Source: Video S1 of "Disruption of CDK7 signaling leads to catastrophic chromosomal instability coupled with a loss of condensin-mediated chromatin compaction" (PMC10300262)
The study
The authors block CDK7, a kinase with roles in the cell cycle and in transcription, in human triple negative breast cancer cell lines, using small-molecule inhibitors or gene disruption, and examine cell division, nuclei and chromatin.

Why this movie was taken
It is one of two movies used to watch chromatin in living cells. MDA-MB-231 cells stably express histone H2B-GFP (green, marks chromatin), overlaid on a grey transmitted-light image of the cells. Cells received either vehicle (DMSO) or 75 nM of the CDK7 inhibitor THZ1; the caption does not say which one this movie shows, so the treatment is unsure. Imaging on a confocal microscope began about 30 h after treatment started, with treatment continued. Single panel. The printed clock runs from 3:34 PM to 8:59 AM the next day (about 17.4 h), roughly 5 min per distinct frame. Scale bar 25 µm. A red arrow was added to the frames; its meaning is not stated.

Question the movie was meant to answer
Do the cells enter and complete division during this period, and how does their chromatin look and move if they do?

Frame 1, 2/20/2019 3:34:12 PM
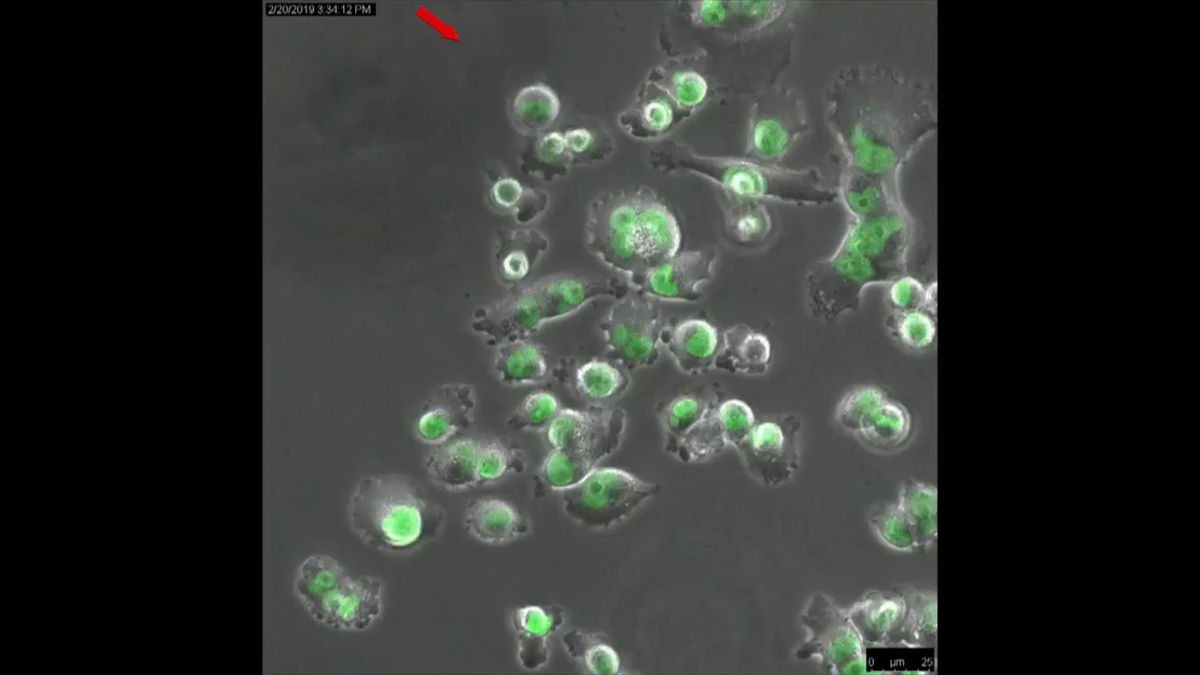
These are MDA-MB-231 breast cancer cells whose H2B-GFP is built into nucleosomes, so the label reports where chromatin lies and how tightly it is packed. In a normal cycle, CDK7 activates CDK1 and CDK2 by phosphorylating their T-loops, and as part of TFIIH it phosphorylates RNA polymerase II. CDK1 then drives chromosome condensation and mitotic rounding; its later inactivation permits chromosome separation and cytokinesis. Blocking CDK7 could therefore stop cells entering mitosis or weaken expression of genes needed to finish it. The movie tests this from about 30 h of treatment, though whether with THZ1 or vehicle is not known.

Most cells now appear to be in interphase: their chromatin fills smooth nuclei, some with dark holes that are probably nucleoli, and many remain spread with ragged margins. Several large cells seem to hold multiple or lobed nuclei, including one with nuclei ringing a granular centre and an elongated one with nuclei in a row. Failed cytokinesis could produce these, but so could cell fusion or closely overlapping neighbours, and this line has some such cells untreated. Many other cells are rounded and refractile. A few hold compact, bar-like chromatin that could be a metaphase plate, but rounding also accompanies poor adhesion or death, so only later chromosome separation would settle it.

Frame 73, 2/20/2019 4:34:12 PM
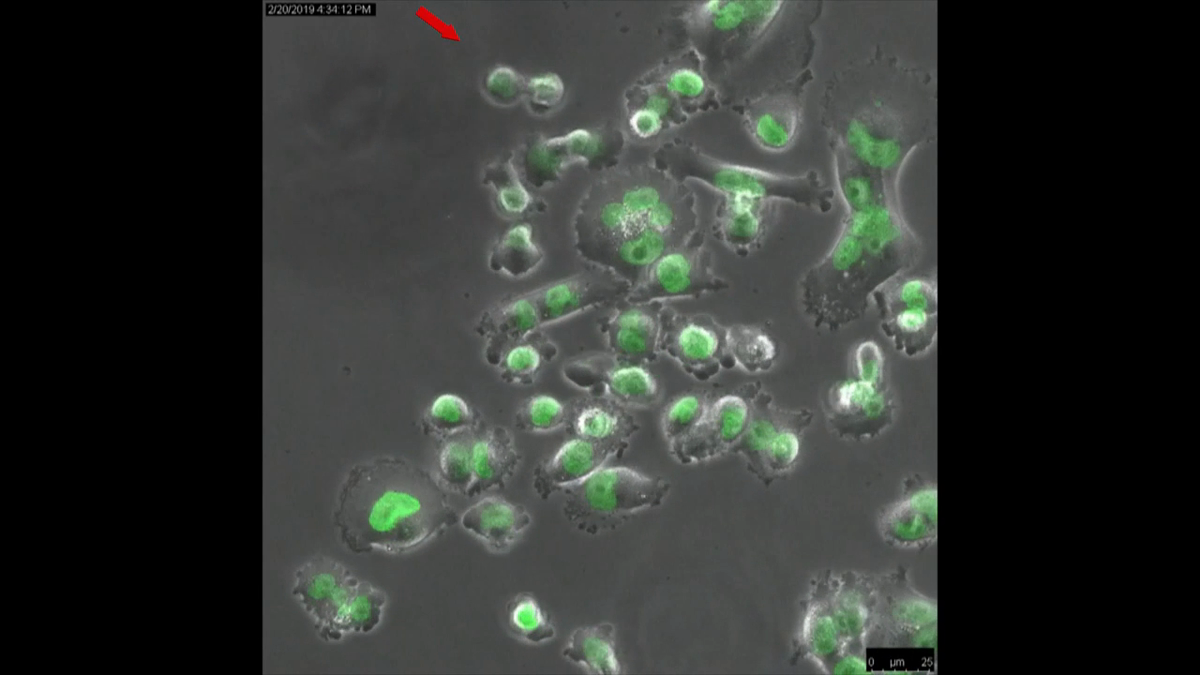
Two cells now carry mitosis through chromosome separation, confirming that their compact bars were metaphase plates. The rounded cell near the arrow holds its H2B-GFP plate until about 3:54, separates it into two sets by 4:04 and is deeply cleaved by 4:14. At 4:34 its daughters are still touching, with broader, dimmer chromatin that suggests decondensing nuclei, though final abscission cannot be resolved. The cell at the right reaches anaphase by 3:54, then elongates and blebs beside a neighbour, so its cytokinesis is harder to follow.

This speed fits the known switch in which APC/C triggers cohesin cleavage and cyclin B destruction; falling CDK1 activity then permits furrowing. These cells evidently had enough CDK1 activity to enter mitosis. That fits vehicle, but two divisions cannot exclude partial CDK7 inhibition.

The multinucleated cells spread or shift without condensing their chromatin, so they probably remain in interphase.

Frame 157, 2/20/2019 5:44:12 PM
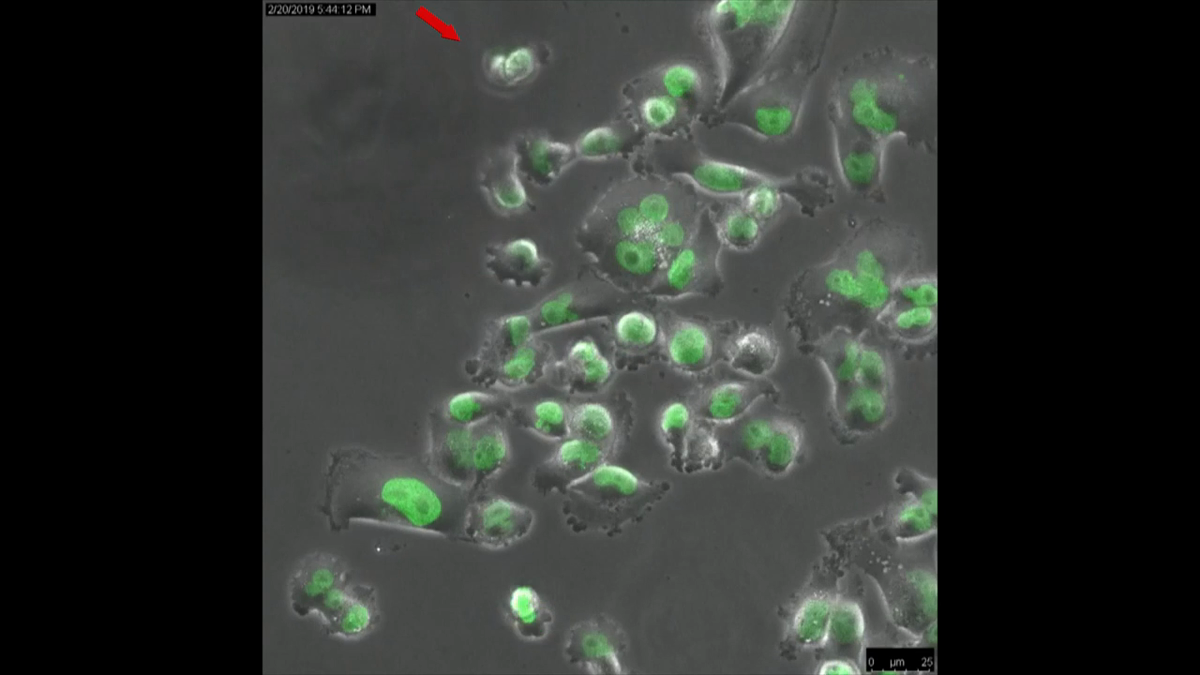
A third cell enters mitosis and separates its chromosomes, so here the cell cycle engine can be followed from an apparently interphase state. This central cell still has an irregular margin at 4:34. It rounds by 4:44, lines its chromatin up as a plate by about 5:00, and two parallel H2B-GFP sets have parted by 5:19. By 5:29 it is blebbing, probably from cortical actomyosin contraction, and at 5:44 two chromatin masses remain close together, so complete cytokinesis is unproven. Rounding to anaphase takes roughly 35 minutes, arguing against a strong block to CDK1 activation or APC/C-driven separation in this cell.

The elongated multinucleated body at the right thins to a strand at 5:09 and comes apart by 5:14 without chromatin condensing. My earlier reading of it as one cell is therefore doubtful: it was probably attached or overlapping cells, although non-mitotic tearing is possible. The cell with ringed nuclei remains in interphase. The arrowed daughters draw back together and overlap, which need not mean fusion.

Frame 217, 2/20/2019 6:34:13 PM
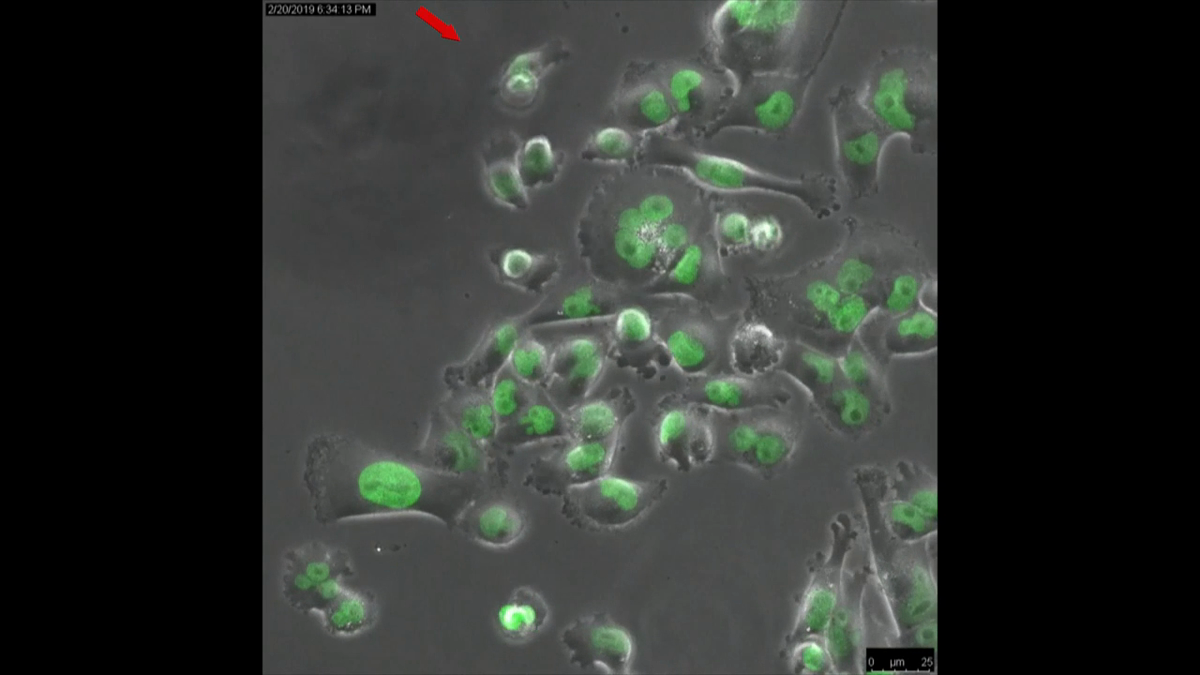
No new cell visibly separates its chromosomes over these 50 minutes, and the system mostly shows cells leaving mitosis and migrating. The central cell that reached anaphase by 5:19 stops blebbing and its H2B-GFP dims and spreads, consistent with chromatin decondensing as CDK1 activity falls. Its two chromatin masses come to lie against each other within what looks like one outline, so cytokinesis may have failed, although tightly apposed or overlapping daughters would look similar. The arrowed pair also stays together while extending a process, suggesting renewed adhesion.

One isolated cell near the bottom keeps very bright, compact chromatin that shifts between one mass and two lobes without producing lasting daughters. That could be a stalled or abnormal mitosis, or dying chromatin turning within the cell.

The cell with ringed nuclei keeps their arrangement, while the cell with the large folded nucleus advances its ruffled margin and carries its nucleus forward, without condensing chromatin. Motility therefore continues in interphase; the treatment remains unresolved.

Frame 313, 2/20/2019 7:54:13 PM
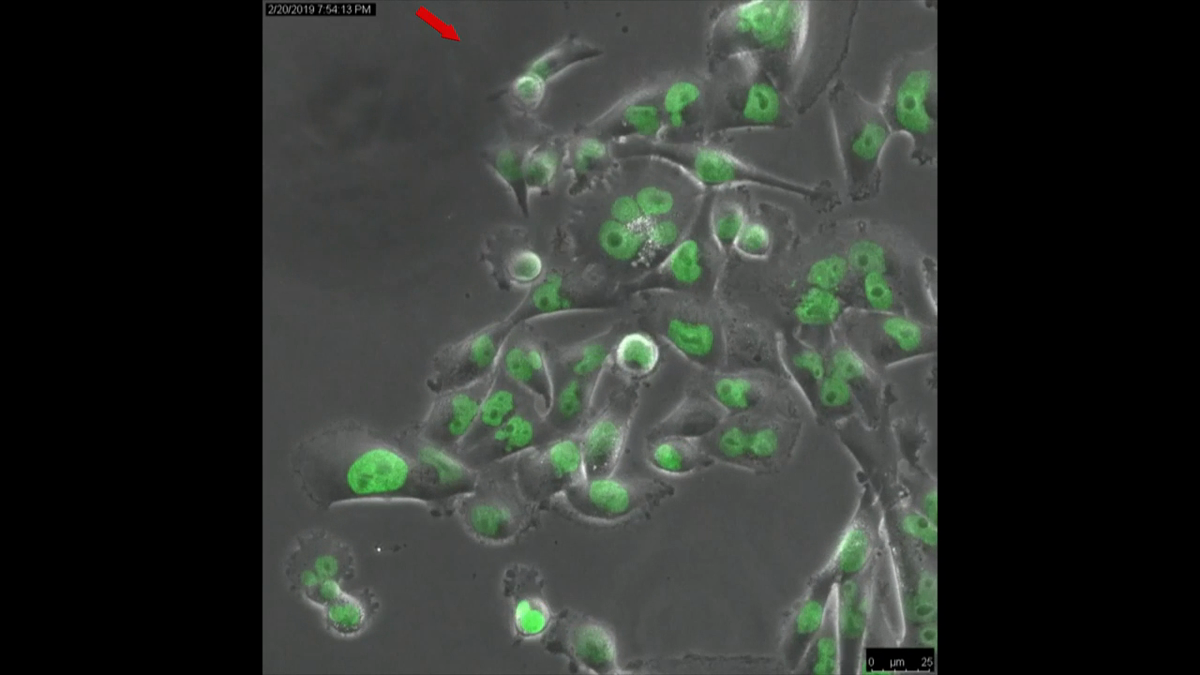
The system spends these 80 minutes mainly in interphase, re-spreading and migrating; no labelled cell shows a new chromosome separation. Beside the cell with ringed nuclei, a cell blebs vigorously until about 6:59, then smooths and keeps a diffuse, intact-looking nucleus by 7:54. Its recovery argues against apoptosis and probably reflects restored attachment between membrane and actomyosin cortex.

A rounded, blebbing cell with no visible H2B-GFP also flattens by 7:14, so some cells apparently lack the reporter and their mitoses could be missed here. Near the centre, the two apposed nuclei left by the 5:19 anaphase stretch into a dumbbell by about 7:10 and then pull apart into two separate interphase nuclei by 7:39 to 7:54. Sister chromatin is thus resolved about two and a half hours after anaphase, though the last link could be either overlap or a thin chromatin bridge, and a membrane between the nuclei is not resolved.

One central cell draws in its ragged margin and becomes strikingly round by 7:54, but its chromatin forms no definite plate, so mitotic entry is unproven. The isolated lower cell still holds bright, lobed chromatin while extending a ruffled margin; that protrusion makes a simple metaphase arrest less convincing, though abnormal mitosis or dying remains possible.

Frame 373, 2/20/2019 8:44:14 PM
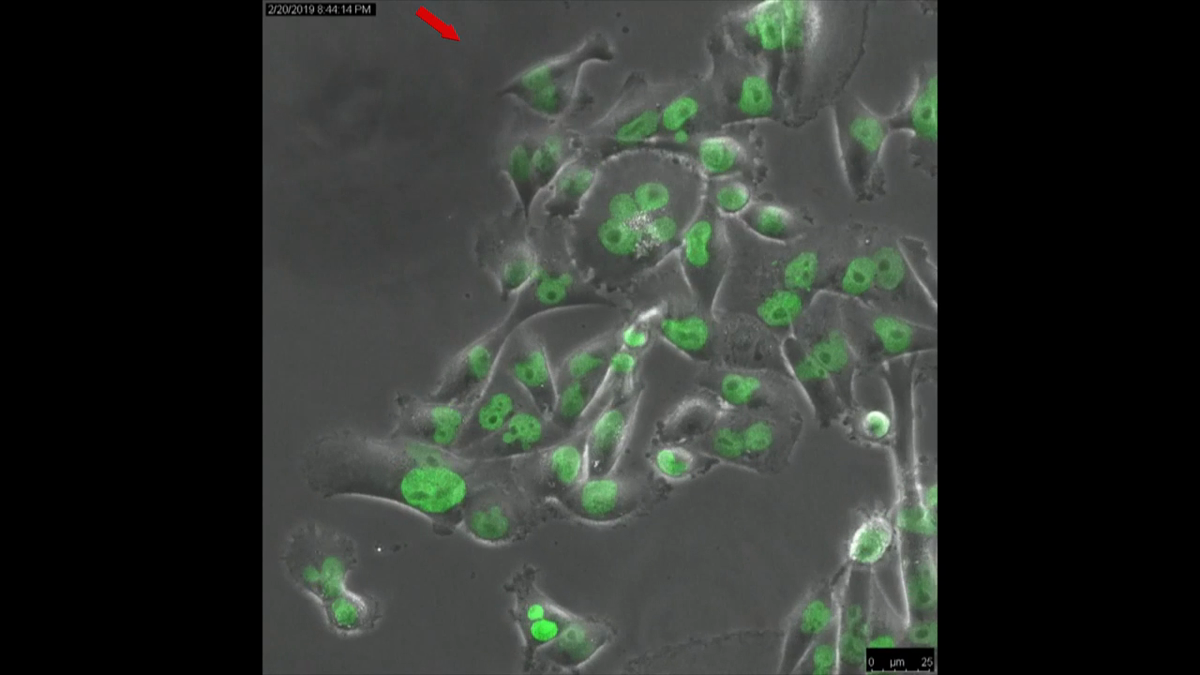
The central cell that had rounded by 7:54 was entering mitosis, and it now runs through to two daughters. Its chromatin clumps by 8:09, probably in prometaphase, lines up as a plate by 8:19 and still holds it at 8:24. By 8:34 two parallel H2B-GFP sets have parted in an elongated cell, and by 8:44 each is a compact mass in its own narrow lobe, so furrowing has followed, though abscission is not resolved. Clumping to separated chromosomes takes about 25 minutes, so spindle attachment and APC/C release look prompt here too. Chromatin is the better clock in this cell, because its body had already been rounded for more than an hour.

The isolated lower cell shows two smooth, unequal masses without a plate beforehand, so this is not anaphase. The same two-lobed shape appeared briefly before 6:00, and the cell's margin still spreads, so a lobed or double interphase nucleus with high H2B-GFP expression is as possible as nuclear fragmentation.

One arrowed daughter flattens by 8:19, restoring adhesion beside its sister. At the lower right a cell has just rounded and blebs without a plate, so mitotic entry is only possible.

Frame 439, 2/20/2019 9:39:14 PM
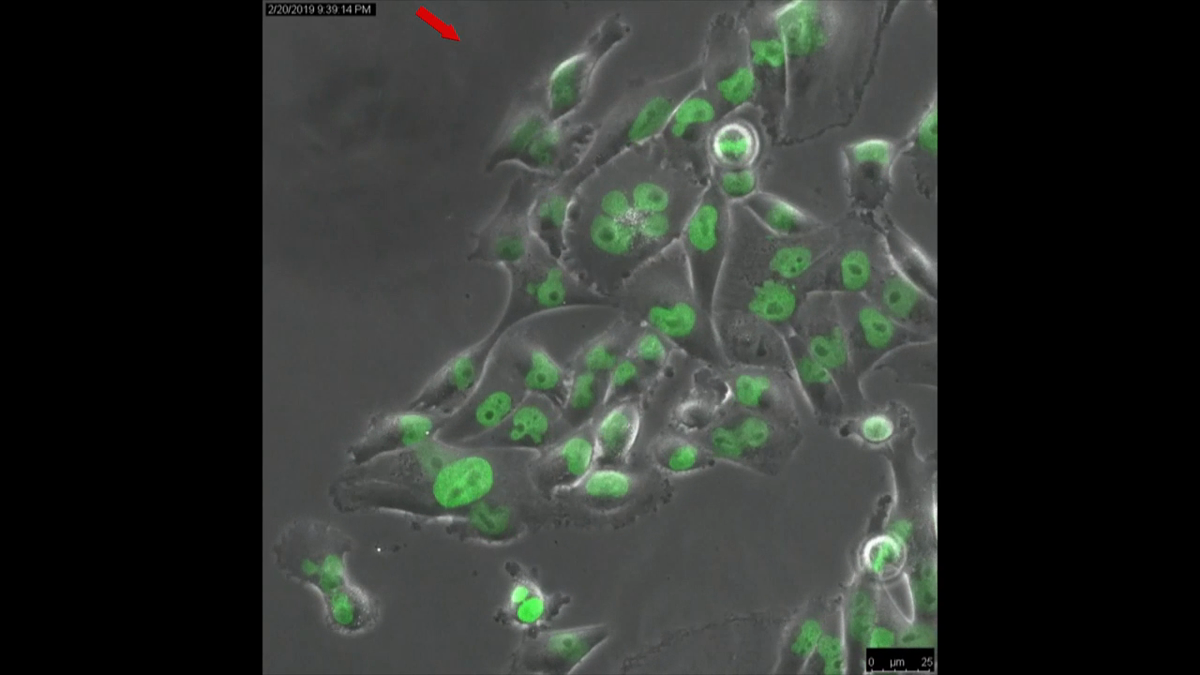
Two more cells enter mitosis, so commitment to division continues. The lower-right cell that was blebbing at 8:44 is tightly rounded by 8:54. Its chromatin is coarse and clumped by about 9:09 and is drawn into an irregular bar by 9:39, probably a plate still aligning. The cell beside the one with ringed nuclei is still flattened at 9:09, rounds by 9:19 and holds a clear H2B-GFP bar by 9:39. Both fit CDK1-driven condensation and spindle capture; chromosome separation is still to come.

The earlier central daughters leave mitosis: between 8:54 and 9:39 their compact chromatin swells and dims into two separate nuclei as the cells flatten, consistent with CDK1 inactivation and renewed adhesion.

The isolated lower cell pulls in its margin after 9:09, keeping two smooth, intensely bright masses that neither fragment further nor shrink. Retraction alone cannot separate dying from a passing loss of adhesion, which many neighbours have shown. The large cell's folded nucleus becomes smoother as its leading edge retreats, perhaps because tension on the nucleus changes; it stays in interphase.

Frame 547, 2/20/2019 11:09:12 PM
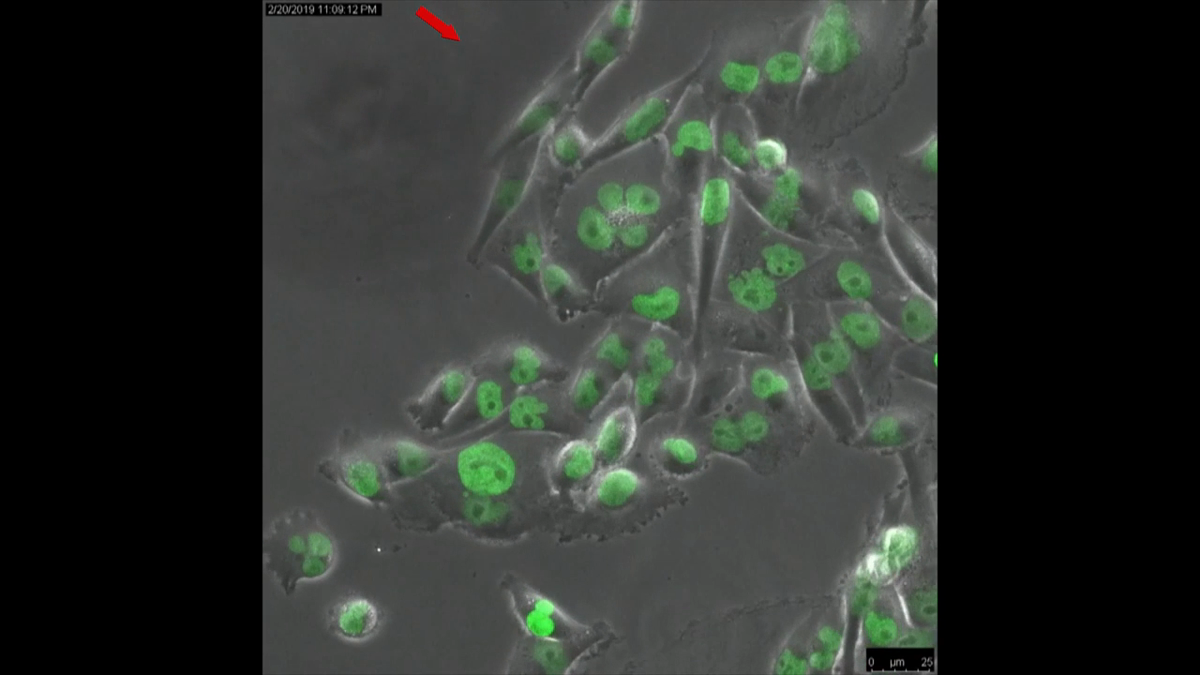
Both cells that had entered mitosis now leave it. Beside the cell with ringed nuclei, the H2B-GFP plate holds at 9:54 and has parted into two sets by about 10:04 to 10:09, roughly 45 minutes after rounding, much as in the earlier divisions. The daughters bleb at 10:24 and draw apart by 10:39, so furrowing was effective. By 11:09 one is spreading with dimmer chromatin while the other stays round, suggesting re-adhesion at different rates. The lower-right cell is slower. Its bar gives way by 9:54 to a broad disc, probably the plate turning to face us, and only at 10:19 does the cell elongate with separated chromatin, becoming two blebbing bodies by 10:24. That is about 90 minutes after rounding, perhaps because late-attaching kinetochores held the APC/C back.

At the lower left, two joined bodies part by 9:54 without condensing. One keeps several nuclear lobes; the other stays round for over an hour without a plate, so rounding alone again does not establish mitosis.

The isolated cell's bright masses persist while an elongated outline surrounds them by 11:09, which would suit a living, spreading cell unless that outline belongs to the overlapping neighbour.

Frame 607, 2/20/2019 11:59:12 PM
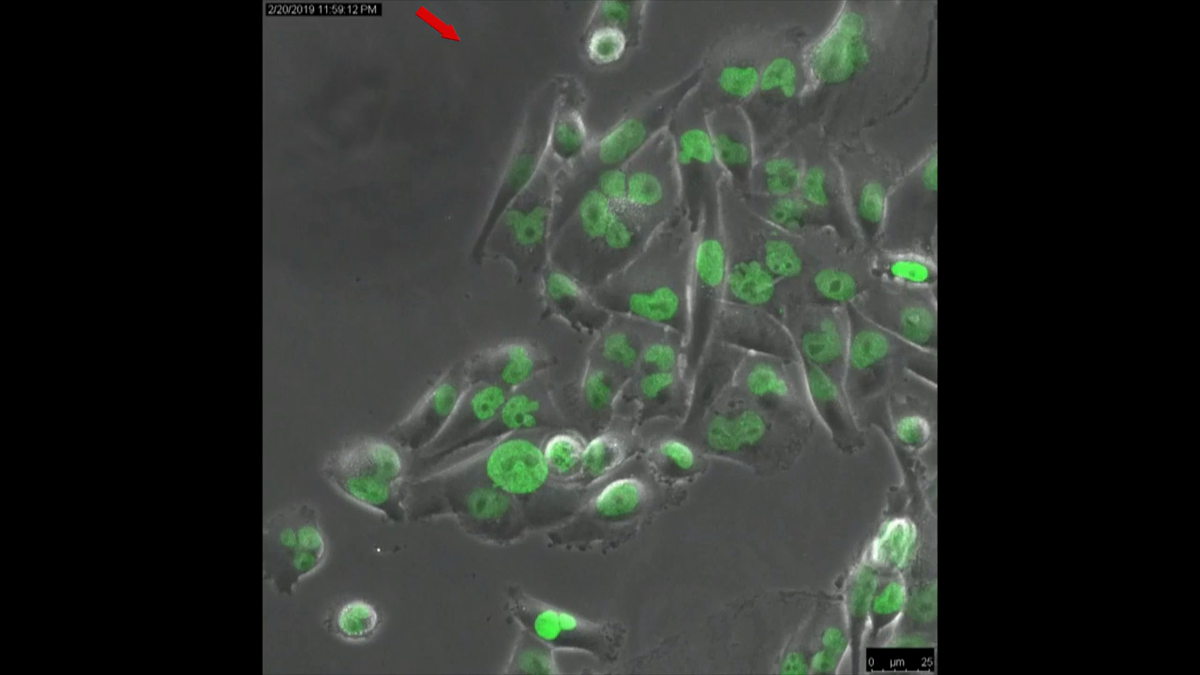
No labelled cell separates chromosomes in these 50 minutes; the system mainly recovers adhesion, migrates and perhaps prepares further divisions. A rounded cell to one side of the ringed-nuclei cell, possibly the lagging daughter, flattens between 11:34 and 11:49, and its H2B-GFP becomes a dim, lobed nucleus, consistent with completed mitotic exit.

Beside the large folded nucleus, a cell rounds more tightly by 11:49 and its chromatin looks coarse and patchy by 11:59, so it may be entering prometaphase. At the top, an elongated cell pulls in and rounds within about 10 minutes, probably by releasing its adhesions under tension; it shows no plate yet.

A cell with equally intense, smooth chromatin crawls in from the right edge, while the isolated lower cell keeps its bright masses inside an elongated, ruffling body. That active margin argues against dying: high H2B-GFP expression in a lobed nucleus could explain the bright, smooth look of both.

